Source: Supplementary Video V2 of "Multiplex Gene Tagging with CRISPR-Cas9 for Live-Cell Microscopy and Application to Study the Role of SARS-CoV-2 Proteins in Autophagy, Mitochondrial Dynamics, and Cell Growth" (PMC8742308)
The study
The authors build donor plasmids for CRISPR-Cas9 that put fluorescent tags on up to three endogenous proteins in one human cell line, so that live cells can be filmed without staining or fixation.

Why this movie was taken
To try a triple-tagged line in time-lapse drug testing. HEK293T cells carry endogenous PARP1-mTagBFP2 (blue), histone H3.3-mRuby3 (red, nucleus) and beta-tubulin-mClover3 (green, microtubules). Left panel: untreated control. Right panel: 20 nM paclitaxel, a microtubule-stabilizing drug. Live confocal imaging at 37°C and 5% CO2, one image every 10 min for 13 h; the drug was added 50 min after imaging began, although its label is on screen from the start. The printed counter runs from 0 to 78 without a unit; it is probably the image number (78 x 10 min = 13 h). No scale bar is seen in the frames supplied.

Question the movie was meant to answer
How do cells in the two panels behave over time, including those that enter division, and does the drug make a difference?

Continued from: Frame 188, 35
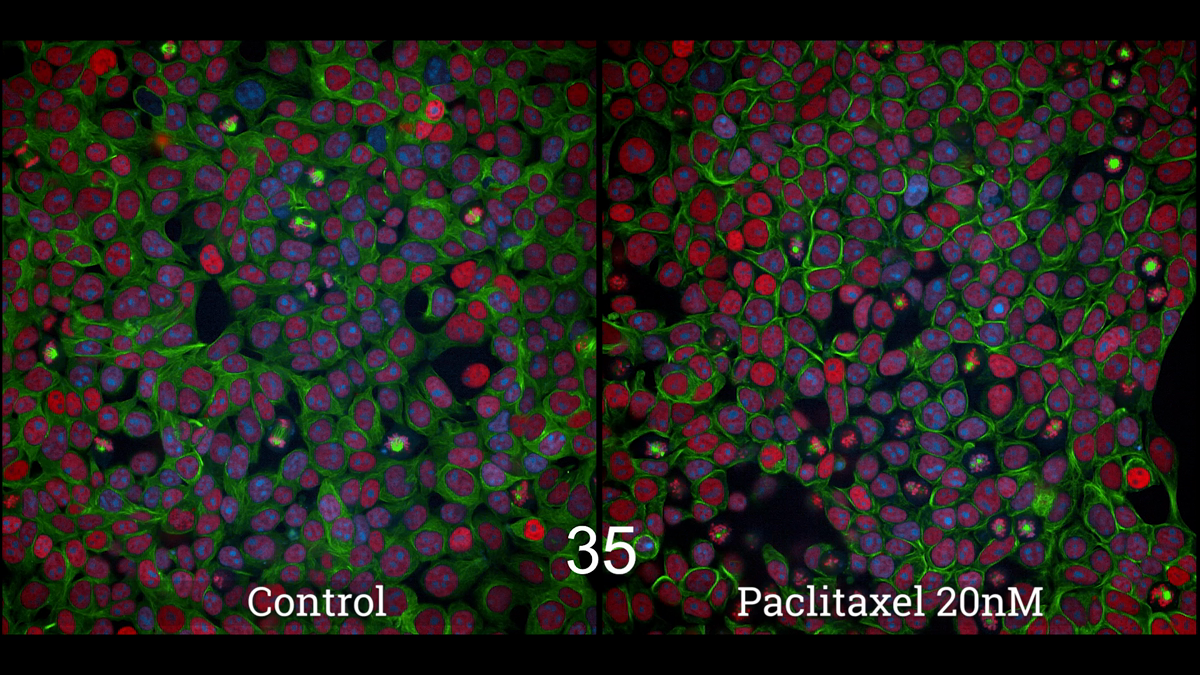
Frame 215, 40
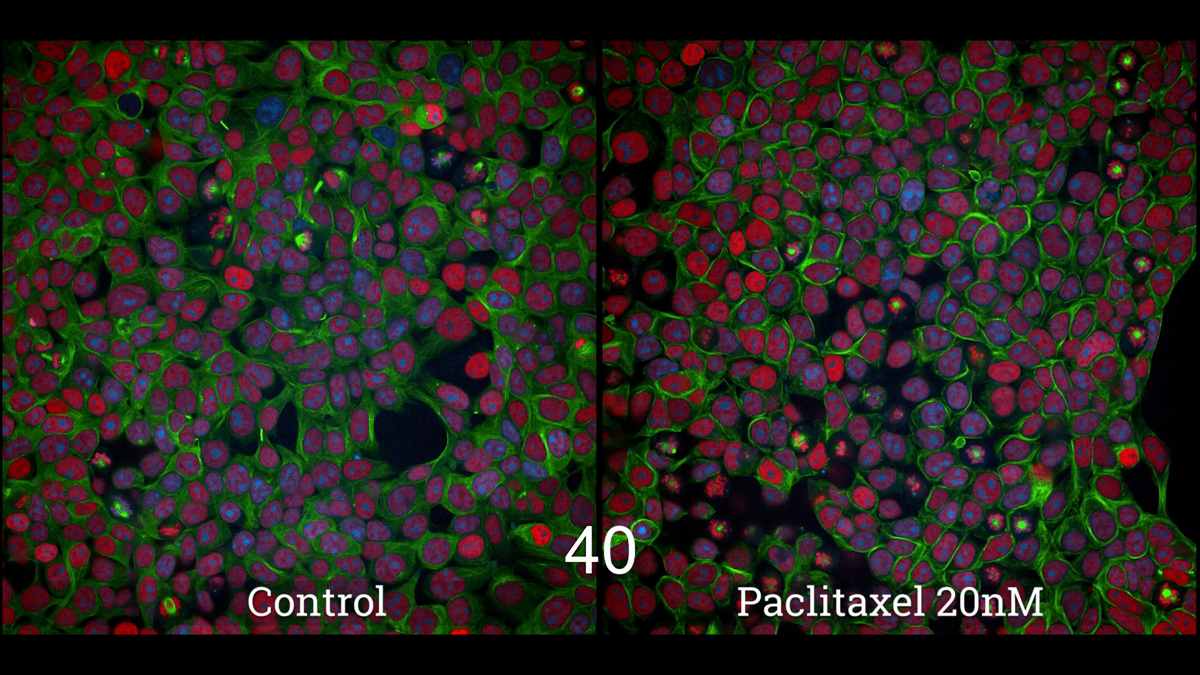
Control cells go on converting spindles into daughters, while paclitaxel-treated cells still accumulate condensed. The control cell left of the right-hand gap holds a round tubulin-rich spindle through clock 36, separates its chromosomes at 37, bundles tubulin between them at 38 and keeps only a thin midbody-like bridge at 39. One of two neighbouring spindle cells above the middle has also left a bridge by 40, but the other is still condensed, so control mitosis varies in length.

The control cell that condensed at 27 and showed several foci has triangular chromatin at 36, then several separated masses with tubulin between them at 37: probably a multipolar anaphase, about 100 minutes after entry. Abnormal geometry therefore need not block exit when microtubules turn over freely. The original large control gap has closed by 38, but another opens in the lower right by 40.

Near the inner edge of the treated panel, a cell with several tubulin foci stays condensed throughout. A neighbour that is still an interphase nucleus at 37 has strongly condensed chromatin between bright tubulin bars at 38 and loose chromosomes by 39-40. Mitotic entry takes one image here too, probably by breaking up the bundled interphase polymer into separate pieces.

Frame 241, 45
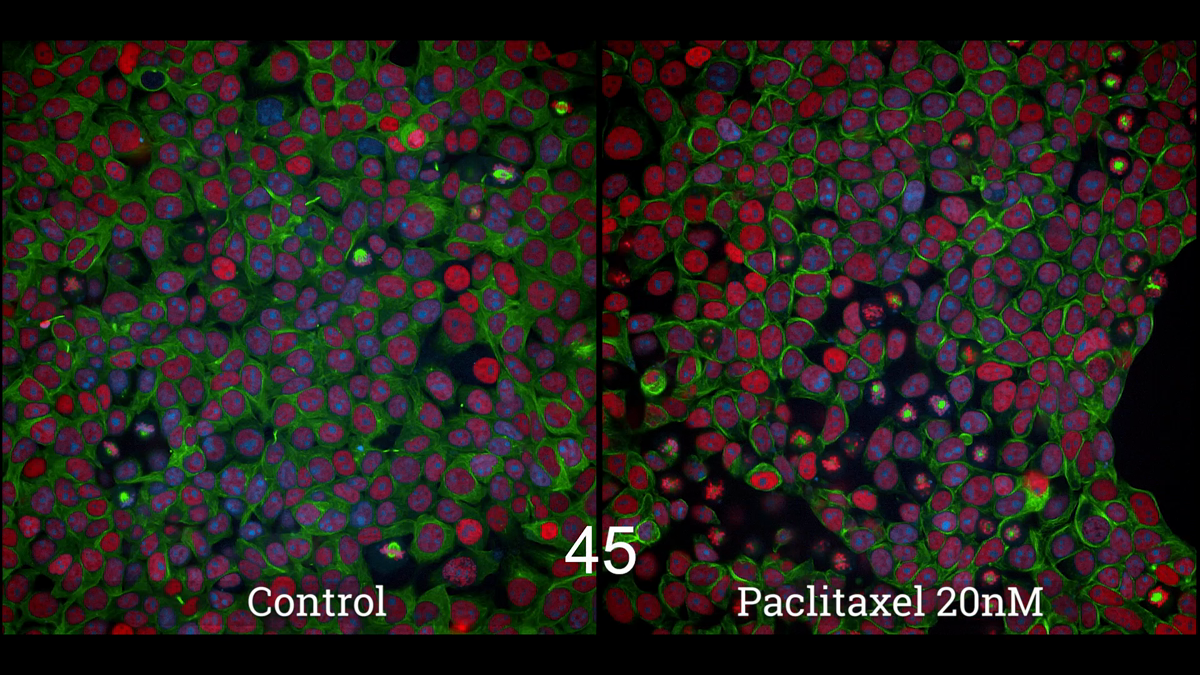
Control cells keep dividing and also seal their sheet, whereas the paclitaxel-treated sheet stays loaded with arrested cells and pulls back. The control gap that opened in the lower right by clock 40 loses almost half its area by 42 and is closed by 45; neighbours probably spread into it, since I see no division at its rim. The remaining spindle cell above the middle separates at 41. Farther right, a prometaphase cell reaches probable anaphase at 43, with a thin bridge there by 45. At the bottom, a nucleus condenses at 41 and holds chromosomes around tubulin by 42, still undivided at 45.

The treated multi-focus cell near the inner edge remains condensed, and condensed neighbours persist toward the middle. The outer margin retracts, losing a thin cell strand after 43. Rounded arrested cells may weaken cohesion, but relaxing tension could do the same. Near the inner edge, one cell rounds up at 44 inside a thick tubulin shell without clear chromosomes, so it may be detaching or slipping out of mitosis; death is unproven.

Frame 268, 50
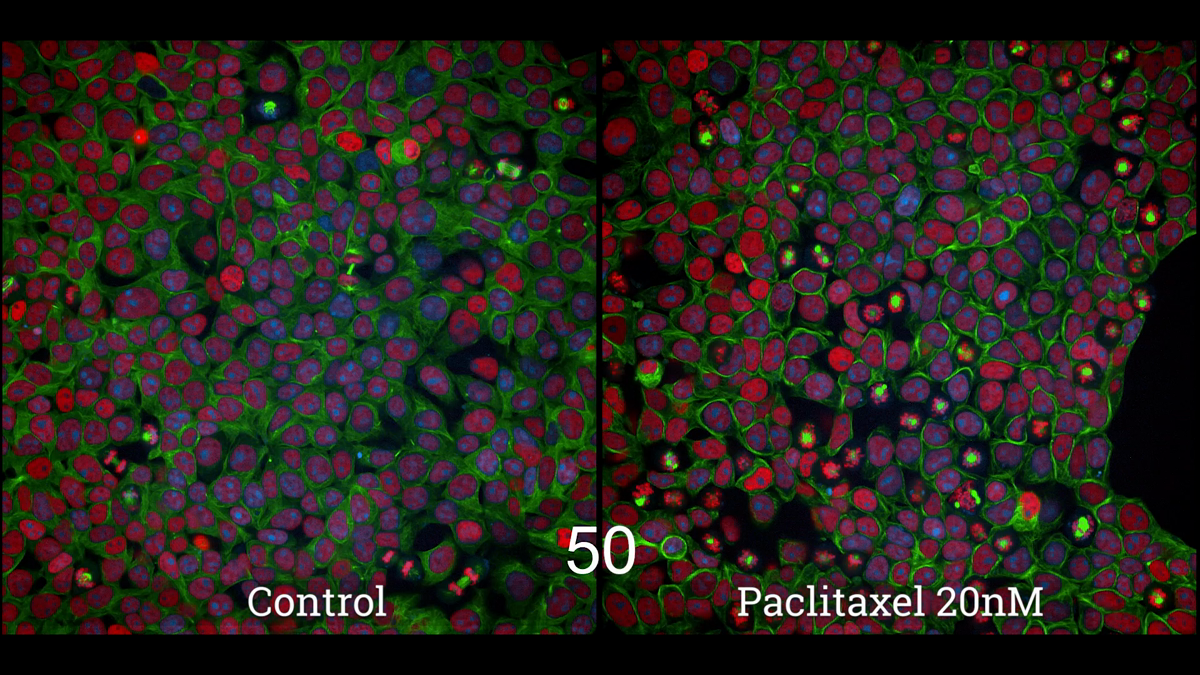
Paclitaxel-treated cells now show how drug-bundled interphase microtubules are turned into disordered spindle material. Left of the middle of their sheet, and again near the lower outer margin, a cell at clock 46 carries a thick tubulin shell, which breaks into several separate foci by 47. The first gathers tubulin among condensed chromosomes by 48-50; the second still has clumped polymer at 50. Mitotic motors and kinases probably dismantle the cortical bundles into extra asters, which the stabilized polymer makes hard to merge. The multi-focus cell near the inner edge stays condensed, another condensed cell appears beside it at 49, and I see no clear anaphase. The shelled cell noted at 44 persists without forming foci, so its fate is still open.

Control cells release their chromosomes: the spindle cell above the middle separates at 49 and has a tubulin bar at 50. Two neighbours at the bottom reach anaphase by 50, one about 80 minutes after its spindle appeared, so slow mitosis alone is not drug arrest.

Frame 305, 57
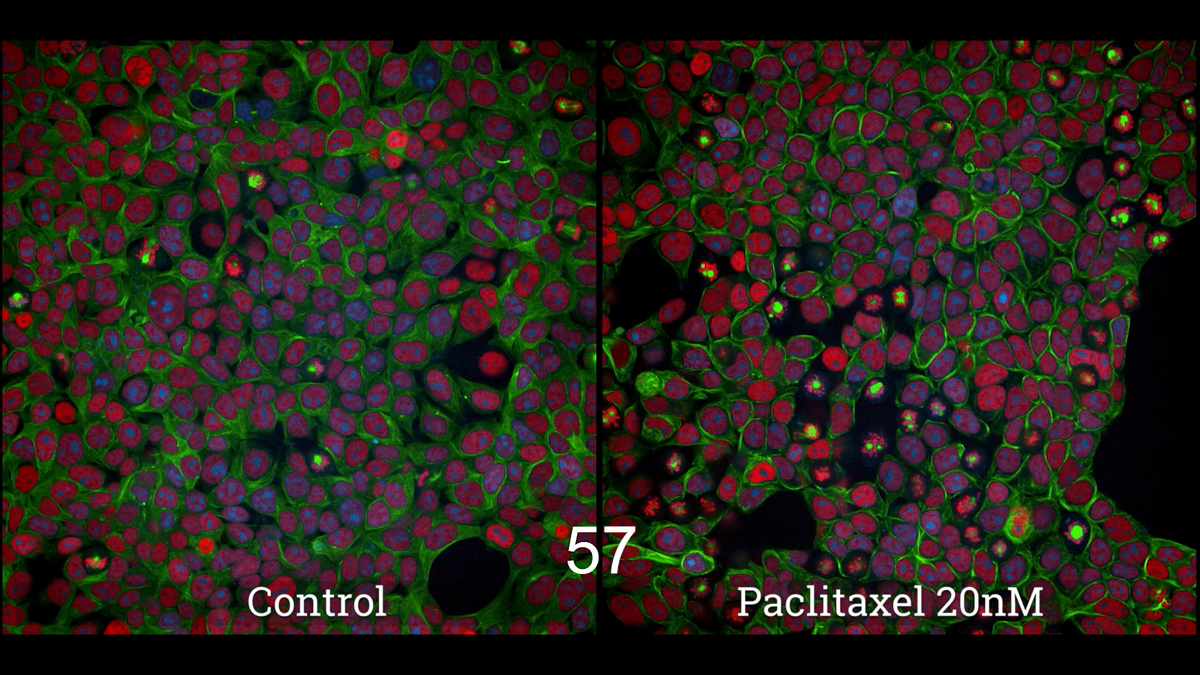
Some paclitaxel-treated cells now leave mitosis after hours of arrest, while others still enter. Near the top, toward the outer edge, a cell condensed for at least four hours splits its chromosomes at clock 53-54 and has small nuclei by 55-57. Another near the top, held with its chromosomes in a plate through 55, shows several tubulin foci among separating masses at 56-57, probably a multipolar anaphase. Exit on such a spindle should scatter chromosomes unequally, though sectioning prevents counting them.

Entry repeats the earlier pattern: left of the middle, a nucleus condensing at clock 50 becomes chromosomes around several tubulin foci at 51, most of which have gathered into one mass by 54. The multi-focus cell near the inner edge is still condensed.

The cell that rounded up inside a tubulin shell at 44 stays filled with tubulin and loses most of its H3.3 signal by 57; degeneration or drift out of the optical section could explain this, as it could a larger mottled cell at lower right. A different shelled cell at the lower inner edge keeps a nucleus with PARP1-rich bodies, so it is in interphase.

In the control, the two lower anaphase cells have tubulin bars at 51, then a hole opens there by 52 and becomes rounder. Tension probably tore the sheet, so gaps alone are not a drug effect.

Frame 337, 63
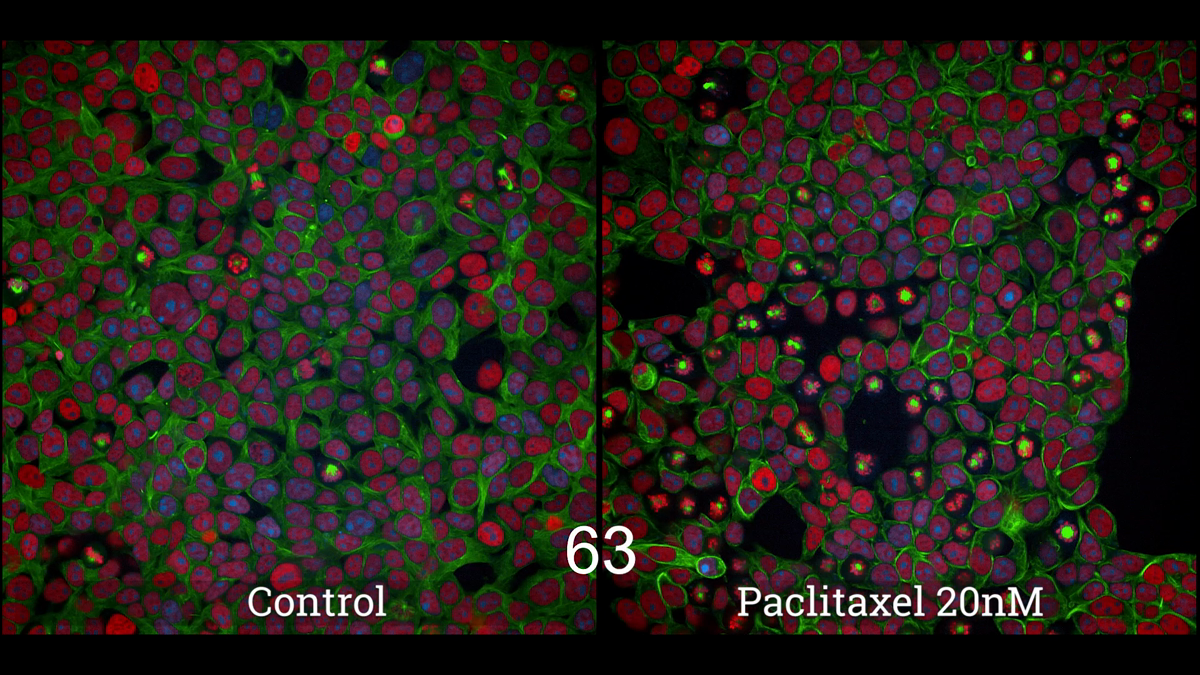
Delayed exit continues in the paclitaxel-treated sheet even as its mitotic pool fills. Below the middle, a cell condensed for at least five hours lines up its chromosomes at clock 58-59, separates them at 60-61 and has two close daughter nuclei with a tubulin bridge by 63. The cell near the top with several foci at 57 leaves small, irregular nuclei linked by tubulin strands by 59-62, as expected after a multipolar division, and a bridge joins the daughters of the other early exit at 58.

Entry and arrest go on beside them. Near the inner edge, a cell holds clumped tubulin and scattered chromosomes by clock 59 and stays that way through 63; three condensed cells below it persist, and another near the top shows bright tubulin foci by 63. The central gap widens beside rounded cells, probably because they adhere less and their neighbours pull away. The large mottled cell at lower right loses its rounded H3.3 signal between 60 and 62, leaving radiating tubulin; extrusion or mitotic slippage could explain this.

Control cells nearly reseal their round hole, mostly after 60, probably by spreading. A spindle cell above the middle separates its chromosomes by 63, although other control cells stay condensed for the hour.

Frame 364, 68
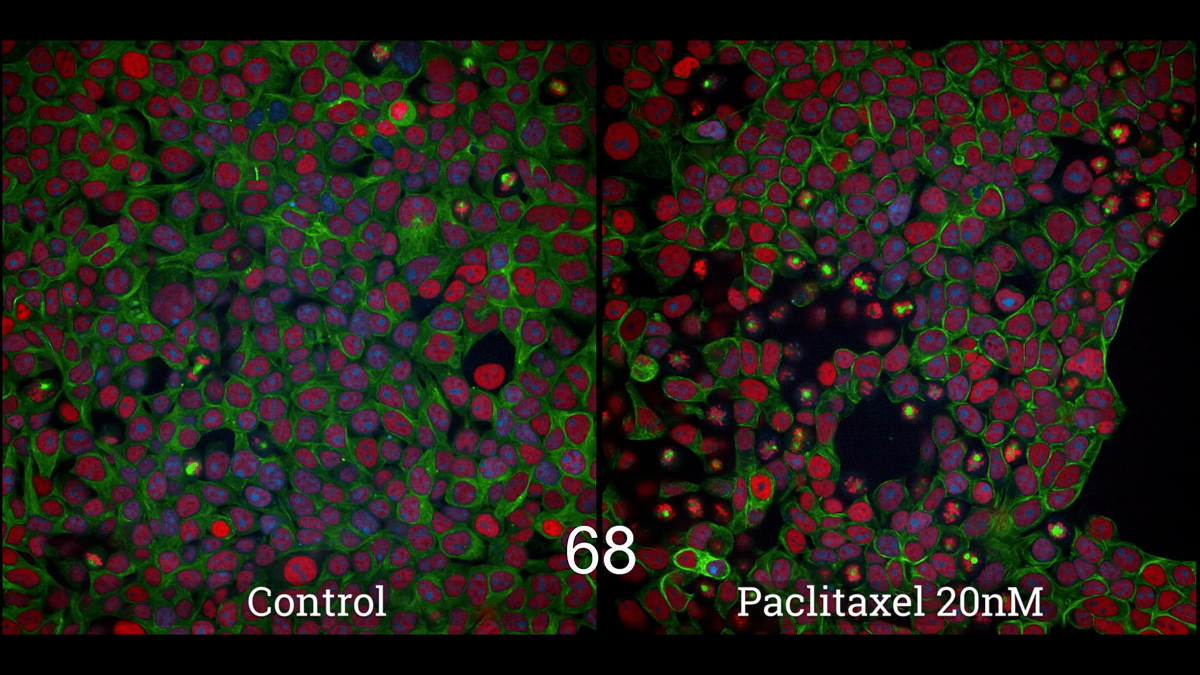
Paclitaxel-treated cells still enter mitosis at their earlier speed more than ten hours after addition; most then stall, and a few get out. Near the outer margin, a cell whose chromosomes formed a plate by 62-63 parts them at 64-65 and has two decondensing nuclei by 67. The daughters that formed below the middle keep their tubulin bridge until 65 and lie pressed together.

Near the central gap, a nucleus with mottled, condensing chromatin at clock 65 becomes scattered chromosomes around several tubulin foci by 66 and remains so at 68. Two cells nearer the inner edge condense at 64 and form multiple foci by 65, and a third shows foci low in the sheet by 67. An older arrested cell left of the round gap keeps an elongated tubulin mass flanked by chromosomes that do not part, so a spindle-like axis alone does not release anaphase. The round central gap enlarges while a lower one nearly closes, so interphase cells can still spread on bundled microtubules.

In the control, the cell that separated at 63 has a thin tubulin bridge by 64, apparently still present at 68, as expected if abscission lags chromosome separation. A strongly H3.3-positive control cell also becomes round and tubulin-rich by 67, possibly dying, so that appearance is not drug-specific.

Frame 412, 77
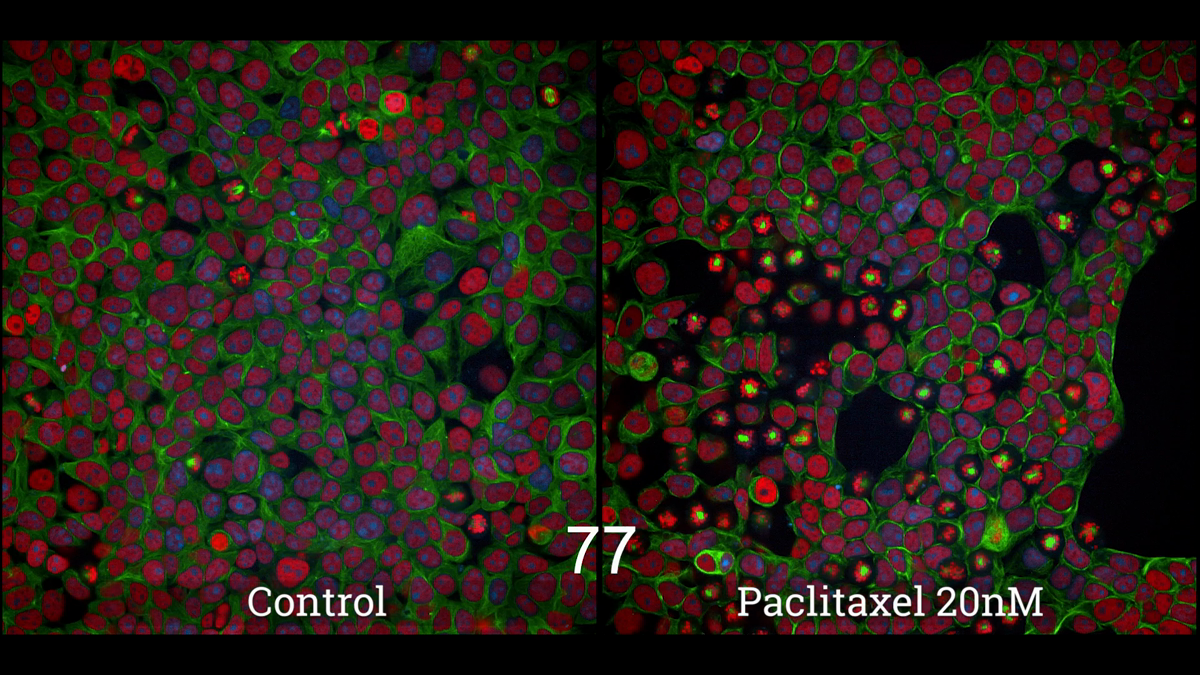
By the end of the movie, twelve hours after addition, paclitaxel-treated cells still enter mitosis faster than they leave it, but some do leave. Near the top outer corner, a cell condensed for about eight hours gains a bipolar-looking spindle at 70-74 and separates its chromosomes at 75-76, a clear anaphase. At the outer margin, a cell that entered around 45 probably divides between 72 and 75, with a tubulin bridge by 77. Near the inner edge, the multi-focus cell held since clock 25 draws its chromosomes into three stacked bands at 76-77, probably an abnormal anaphase. Left of the round gap another forms a straight plate at 74-76.

Entry continues: near the inner edge, a nucleus condensing at clock 71 has scattered tubulin foci by 72, which gather into clumps by 74. Motors can therefore probably still cluster drug-induced asters, and clustering may be what lets some cells exit. Three arrested cells nearby hold for the full 90 minutes. The treated sheet also tears anew: a gap opens in its outer half by 71, with a condensed cell on its rim, then narrows after 74.

In the control, a spindle cell near the top, visible from 71, has apparently split its chromosomes by 77. The cell near the upper right, condensed at the start, appears condensed still, so the contrast is accumulation across the population, not duration in every cell.

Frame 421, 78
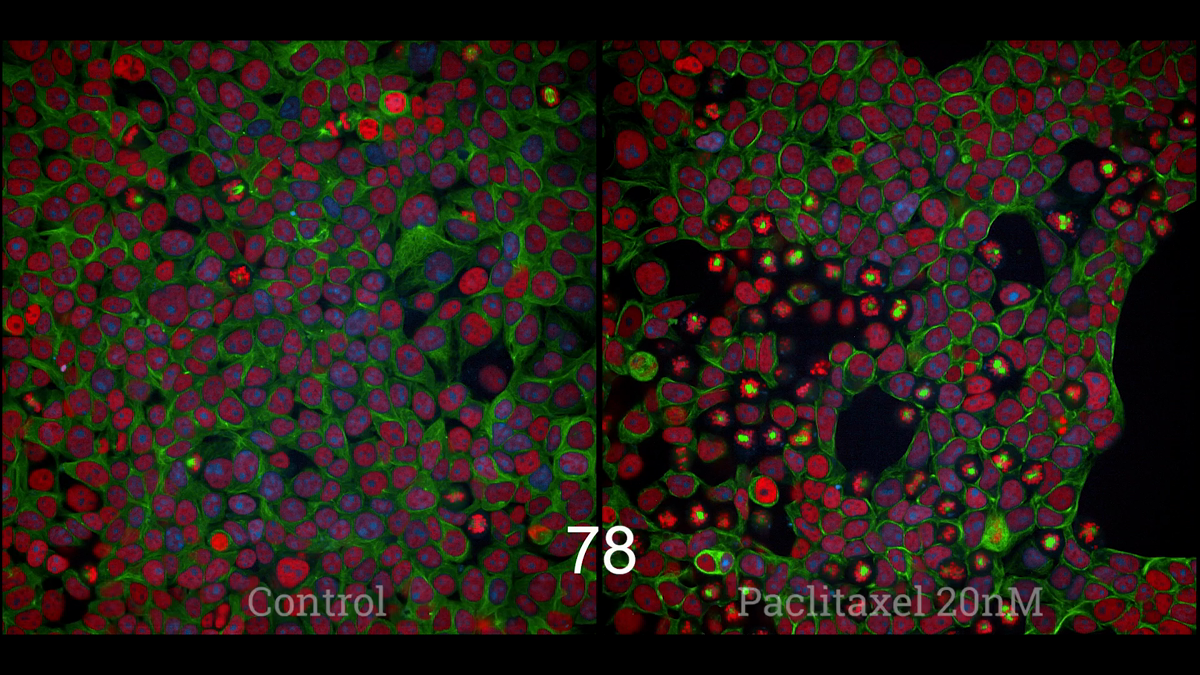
Neither population visibly changes in this last step: every cell, including the rounded mitotic ones, has the same shape and position at clock 78 as at 77. Ten minutes moves chromosomes and gap edges everywhere else in the movie, so this is the final image held on screen rather than a real pause. It adds no evidence about arrest or exit, and the treated cell with three chromatin bands is left with its division unfinished.

The closing state still answers the question. The control is a nearly continuous sheet with about 14 condensed or dividing cells, much as at the start, because most entrants divide and rejoin it. The treated sheet holds about 60, most with chromosomes scattered around clumped tubulin, as expected if entry continues while stabilized microtubules keep the checkpoint active. The block is leaky: several cells have separated their chromosomes after hours of delay, some of them abnormally, so accumulation reflects very slow exit rather than none. Checkpoint signalling itself was not measured, and whether the rest die, slip or divide late lies beyond this movie.

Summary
These HEK293T cells form a cycling sheet in which beta-tubulin, H3.3 and PARP1 report microtubules, chromatin and interphase nuclei. Dividing cells replace their cytoplasmic array with a spindle whose dynamic microtubules must attach every chromosome before the checkpoint permits anaphase. Before drug (clock 0-5), both sheets divide. Paclitaxel, which damps microtubule turnover, is due at about clock 5. Interphase tubulin begins to bundle by 6, and by 10 many treated cells carry thick cortical bands while a spindle built before the drug has collapsed. Condensed or dividing treated cells rise from about 16 at clock 0 to 19 at 16, 32 at 35, 44 at 57 and 60 at 77; the control stays at about 10-15. Entry continues to the end, often through scattered tubulin foci that later clump. Exit becomes very slow rather than absent: at least seven treated cells separate their chromosomes after hours of delay (26-28, 53-57, 60-61, 64-65, 75-76), some abnormally. Control cells usually reach anaphase within about 20-100 minutes. The treated sheet also retracts and tears; the cause is uncertain, since the control tears briefly at 52. Persistent checkpoint signalling best explains the delay, but was not measured.

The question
The movie clearly answers that the drug makes a difference. Control cells enter mitosis, separate chromosomes and form daughters (16-20, 36-39, 49-50), so their mitotic number stays level. Treated cells enter at similar speed (24-25, 65-66) but most remain condensed around disordered tubulin for hours. One cell that entered before the drug appears condensed from 1 to 77, while another divides about 3.7 hours after entering at 4-5. The difference is in the population, not every cell: one control cell near the upper right is condensed from 0 to 47 and, after leaving the optical section, apparently again to 77.

The mechanism and final fate are only partly answered: checkpoint activity is unmeasured, sectioning hides some cells, counts were made by eye, and one field per condition gives no replication.

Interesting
1. Treated cells entering mitosis break bundled interphase tubulin into several foci (37-38, 46-47, 50-51), which may later cluster (51-54, 72-74). Interphase bundles may supply extra asters. The sequence is fairly certain, its origin is not. Labelled centrosomes, photoconverted tubulin and dynein or Eg5 inhibition would test it.

2. The arrest leaks. Treated cells divide after roughly 3.5 to 8 hours, with lobed or ring-shaped daughter nuclei (28-32), several tubulin foci at exit (56-57) or three chromatin bands (76-77). In other lines, low-nanomolar paclitaxel makes cells divide on multipolar spindles, some of which focus into two poles first [PMC10602348]. Focusing may therefore set when a cell escapes. Exit is clear, chromosome loss is a guess. Three-dimensional imaging with kinetochore, Mad1 and cyclin B reporters would separate checkpoint satisfaction from slippage.

3. One control cell condenses at 27, shows Y-shaped chromosomes at 31 and divides into several masses at 37. With the long-condensed control cell, this suggests spontaneous mitotic errors, perhaps from extra centrosomes, in a line known to be aneuploid. Confidence is moderate, from single optical sections. Imaging with a centrosome marker, comparing tagged and parental lines with and without illumination, would test it.

